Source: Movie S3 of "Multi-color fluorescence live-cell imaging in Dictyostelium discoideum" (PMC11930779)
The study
The authors test newer fluorescent proteins and a near-infrared HaloTag label in the social amoeba Dictyostelium discoideum, alone and as protein tags, for live confocal imaging in several colours at once.

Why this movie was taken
It follows four signalling and cytoskeletal probes together in vegetative (growth-stage) Ax4 cells on a coverslip. Panels from left to right: merge; cyan, PH domain of Akt-mTurquoise2 (reports the membrane lipid PIP3); yellow, CRIB of PakB-Achilles (reports Rac-GTP, active Rac); magenta, mCherry-RBD of human Raf1 (reports Ras-GTP, active Ras); red, Halo-Lifeact with a near-infrared ligand (reports F-actin). The panels carry no names; this order is inferred from their colours and the caption. Expression level can differ between cells. Spinning-disk confocal, one frame every 10 s, 13 frames; the printed clock (read as min:s) runs from 00:00 to 02:00. Scale bar 10 µm. No drug or stimulus is mentioned.

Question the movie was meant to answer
Where in the cell is each of the four probes found over time, and how do their distributions relate to one another and to changes in cell shape?

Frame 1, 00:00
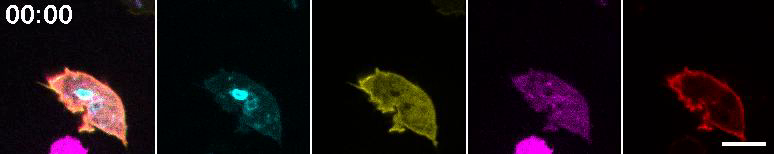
This is a growth-stage Dictyostelium amoeba, which both crawls and drinks with the same cortical machinery. In other work on axenic cells, patches of active Ras, PIP3 and active Rac coincide on the plasma membrane, and the actin activator SCAR/WAVE forms a ring at the patch edge that raises a ruffle around it [PMC5154761]. The ruffle becomes a cup, closes and buds off a macropinosome, and related circuits drive pseudopods. The four probes ask where each part of this system sits as the cell changes shape.

At the start the cell is elongated, with a smooth convex side and an irregular concave side bearing two protrusions around a notch. Lifeact outlines the whole cortex, so F-actin supports the entire edge, and PakB-CRIB joins it most strongly at one end and on the protrusions, where Rac is probably driving actin growth. The strongest PIP3 signal is internal: the PH domain coats or fills a compartment about 3 µm long, with a fainter ring beside it. Neither has an obvious actin coat, so they are probably macropinosomes that have shed their actin, though their uptake was not seen. Raf1-RBD is mostly cytosolic, with no clear Ras patch on the membrane. The neighbour's intense RBD signal with little of the others probably reflects higher expression, not higher Ras activity.

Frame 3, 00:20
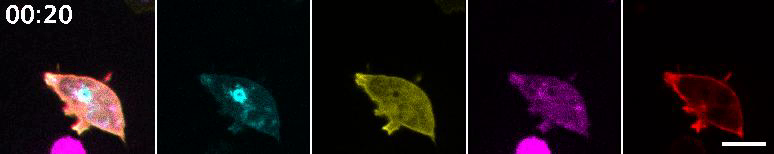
The cell is remodelling its edge without clearly travelling, while its internal PIP3 compartment changes form. By 00:10 the PH domain forms a ring around a dark lumen that also excludes PakB-CRIB and Raf1-RBD. This settles the earlier doubt: PIP3 coats a vacuole's membrane rather than filling it. By 00:20 the lumen looks smaller and the coat lumpy, still without an actin shell. That fits a young macropinosome shrinking or gathering PIP3-bearing vesicles, though a tilt through the focal plane could look similar. The second ring has lost its clear lumen and dimmed, so it has either lost PIP3 or left the plane.

At the edge, the broad end narrows to a point and then blunts into a tip rich in F-actin and Rac-GTP. RBD and PH rise there slightly, perhaps from Ras–PIP3 signalling or simply folded membrane. The concave-side protrusions reshape and the notch between them widens, while a thin, Lifeact-rich, filopodium-like projection appears on the convex side with little CRIB.

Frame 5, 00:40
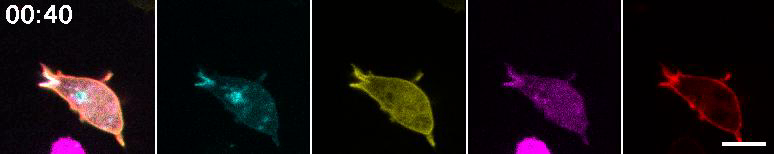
The cell is concentrating its protrusive machinery at the tapered end, which opens into a fork by 00:30 and extends two longer arms by 00:40. PH and RBD now join CRIB and Lifeact there, with PH lining the cleft and Lifeact strong at its base. This strengthens the case that the faint rise at 00:20 was the start of Ras–PIP3 signalling, with Rac building actin around it. In one optical slice, a fork could be a macropinocytic cup cut lengthwise, or two separate pseudopods; no closure is seen. Folded membrane may still add to the signal.

Meanwhile the concave-side protrusions shrink at 00:30 and are nearly gone by 00:40, perhaps because the fork competes for actin and its regulators. The opposite end draws out into a thin tail. The internal vacuole's PH coat dims by 00:40 while the fork's PH persists, so bleaching alone is unlikely; PIP3 is probably being broken down, or the vacuole is leaving focus. The convex-side projection is thicker and now contains CRIB, so it is less filopodium-like than I suggested.

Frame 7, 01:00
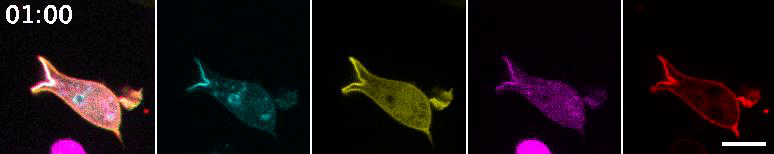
The cell has expanded its forked end into a wide, open concavity, and the probe layout now favours a macropinocytic cup cut lengthwise over two separate pseudopods. The arm tips spread from about 5 to 8 µm apart, while PH and RBD form one continuous lining along the inner face and are much weaker outside. Ras and PIP3 therefore probably share one membrane domain, with CRIB and Lifeact marking Rac-driven actin growth beneath it and out to the lips. The cup has not closed.

On the convex side, the earlier projection is down to a stub by 00:50. A separate ruffle nearer the tail first shows as a faint Lifeact patch, then is several micrometres across by 01:00, rich in CRIB and Lifeact but with PH and RBD no higher than in the cytosol. Rac and actin may need little Ras–PIP3 signal there. It may partly have moved into the plane, so Lifeact's earlier appearance does not establish order.

The vacuole's PH coat keeps weakening. Its lumen stays in the plane as a CRIB-excluding void, and the ring looks cleaner because the coat no longer swamps the lumen. Cytosolic PH holds steady, so bleaching is not the cause and the vacuole is probably losing its PIP3.

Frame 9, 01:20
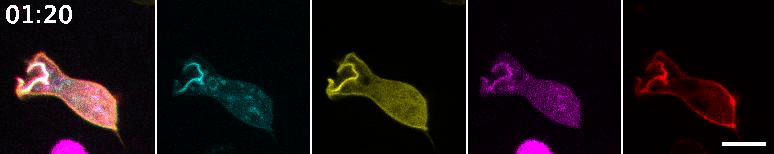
The cell is now drawing the cup's mouth in, as expected if it is a macropinocytic cup approaching closure. The lips stay about 7 µm apart until 01:10, then curl toward each other to leave a gap of roughly 2–3 µm by 01:20. The lumen is still open in this plane, so uptake is not yet shown.

Cytoplasm now separates the two faces of the cup wall, making the asymmetry clearer. PH and RBD stay on the inner face, while CRIB and Lifeact mark both faces, most strongly the inner. At the lower lip, CRIB extends past the strongest PH, fitting Rac-driven actin growth at the rim of a Ras–PIP3 domain.

The convex-side ruffle collapses to a stub by 01:10 and is nearly gone by 01:20, perhaps because it lacked that domain. Lifeact strengthens at the tail-end cortex with little CRIB, suggesting contractile rather than protrusive actin. The vacuole moves several micrometres toward the cup, probably with cytoplasm flowing forward, and its PH ring fades.

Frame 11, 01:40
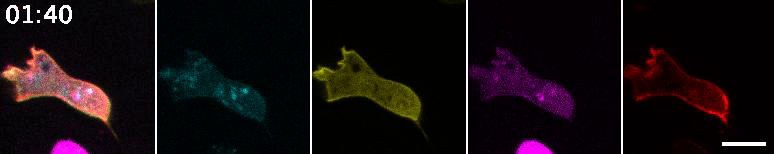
The cup's mouth appears to close in this plane, but whether it swallowed fluid remains unresolved. By 01:30 PH, CRIB and Lifeact outline a lumen about 2 µm long, and the PH and CRIB lining forms a complete loop, with an arm still projecting outward where the lips met. RBD weakens on the lining while PH stays strong, so Ras activity is probably falling before PIP3. By 01:40 the loop and its lumen are gone, leaving only diffuse PH. A sealed macropinosome may have left this plane, or the cup may have constricted and then failed, as some cups do in other work [PMC7614961].

The front is now ragged. CRIB and Lifeact mark small projections with little PH or RBD, so Rac-driven actin probably continues there after strong PIP3 has ended. The front advances while the rear follows by roughly 1–2 µm, and Lifeact intensifies at the rear cortex, supporting contraction there and net crawling.

The earlier vacuole, probably the same one, stays in plane near the front as a dark CRIB-excluding void without a PH ring, so its loss of PIP3 is real rather than a change of focus. In the rear cytoplasm, where PH and RBD were already patchy, compact spots bright in both now stand out, perhaps endosomes that gathered or moved into focus.

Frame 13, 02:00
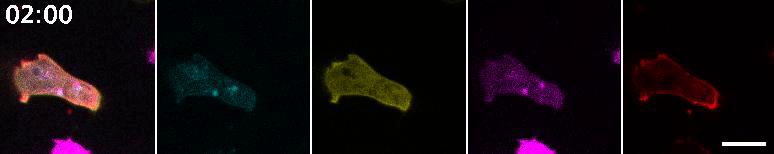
The cell is now contracting from both ends rather than crawling. The rear advances about 2 µm while the ragged front withdraws by a similar distance, shortening the cell from roughly 27 to 21 µm. Lifeact remains strongest along the rear cortex, fitting contraction there, though it is dimmer than at 01:40. The thin tail is reduced to a very faint thread at 01:50 and is lost by 02:00, probably because it detached or was drawn in. The front's projections retract or smooth into a blunter edge, leaving one CRIB- and Lifeact-positive stub, so Rac-driven protrusion is waning.

A PH patch about 2 µm across near the front at 01:50, with no matching RBD or CRIB, is gone by 02:00, too brief to identify. No persistent new PIP3-coated vacuole appears, so the cup's uptake stays unproven. The CRIB-excluding vacuole persists without a PH ring. Two rear compartments keep their RBD and PH signals, offset by about 0.5 µm in one, which may only reflect its movement between exposures. They may be endosomes carrying Ras-GTP and PIP3, or degradative compartments holding acid-tolerant mCherry and mTurquoise2.

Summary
This amoeba uses one cortical actin system for making cups, ruffling and crawling. In other work, active Ras, PIP3 and active Rac coincide inside a macropinocytic cup, and a SCAR/WAVE ring at the patch edge drives the actin walls [PMC5154761]. At 00:00 Lifeact outlines the whole cortex, while PH is strongest on an internal vacuole, probably an earlier macropinosome. From 00:30 the tapered end forks, and by 01:00 it is a wide concavity lined by PH and RBD, with CRIB and Lifeact along its walls and lips. The mouth narrows by 01:20, the lining forms a closed loop in this plane at 01:30, and it is gone by 01:40. No new coated vacuole persists, so uptake is unproven. A convex-side ruffle rich in CRIB and Lifeact comes and goes between about 00:50 and 01:20. Lifeact builds up at the rear from 01:10 to 01:40 as the cell crawls, probably by rear contraction. By 02:00 the thin tail is lost, the ragged front has partly withdrawn and the cell is shorter.

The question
The movie answers it partly. Distribution is clear: Lifeact follows the whole cortex; CRIB marks cortex and protrusions and is excluded from vacuoles; PH marks the cup's inner face and vacuoles; RBD is mostly cytosolic but joins PH in the cup (00:30–01:30). All four overlap there, with CRIB and Lifeact extending more widely. They separate in the convex-side ruffle (01:00), where PH and RBD are no higher than in the cytosol, and at the rear (01:10–02:00), where Lifeact is strong with little CRIB. Order is partly visible: CRIB and Lifeact already marked the future cup end at 00:00, before PH and RBD rose together there at 00:30, and RBD weakened at 01:30 while PH was still strong. Cause remains unresolved: frames are 10 s apart, in one plane of one cell, and folded membrane can raise any signal.

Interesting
First, the convex-side ruffle carried Rac-GTP and F-actin with little Ras or PIP3 signal and soon collapsed. The Ras–PIP3 domain may stabilise a protrusion into a cup. Confidence is low, from one event; test by comparing ruffle lifetimes in volume imaging, with and without PI3-kinase inhibition.

Second, the internal vacuole had a PH coat without an actin shell and lost it steadily from about 00:30 to 01:20 while its lumen stayed in plane. In other work, PIP3 on new macropinosomes is quickly converted to PI(3,4)P2 [PMC8980073], which Akt's PH domain also binds, so the coat may be that later lipid. The actin-free coat and its loss are fairly certain, its lipid is not; test with PIP3-specific and PI(3,4)P2-specific reporters and a fluid-phase dye.

Third, late rear compartments contain RBD and PH, offset by about 0.5 µm in one. They may be signalling endosomes or degradative compartments retaining acid-tolerant fluorophores; motion between exposures could cause the offset. RBD-bright spots also occur in slug cells carrying the same probes. Confidence is low; test with a Ras-binding-dead RBD and a lysosomal marker.

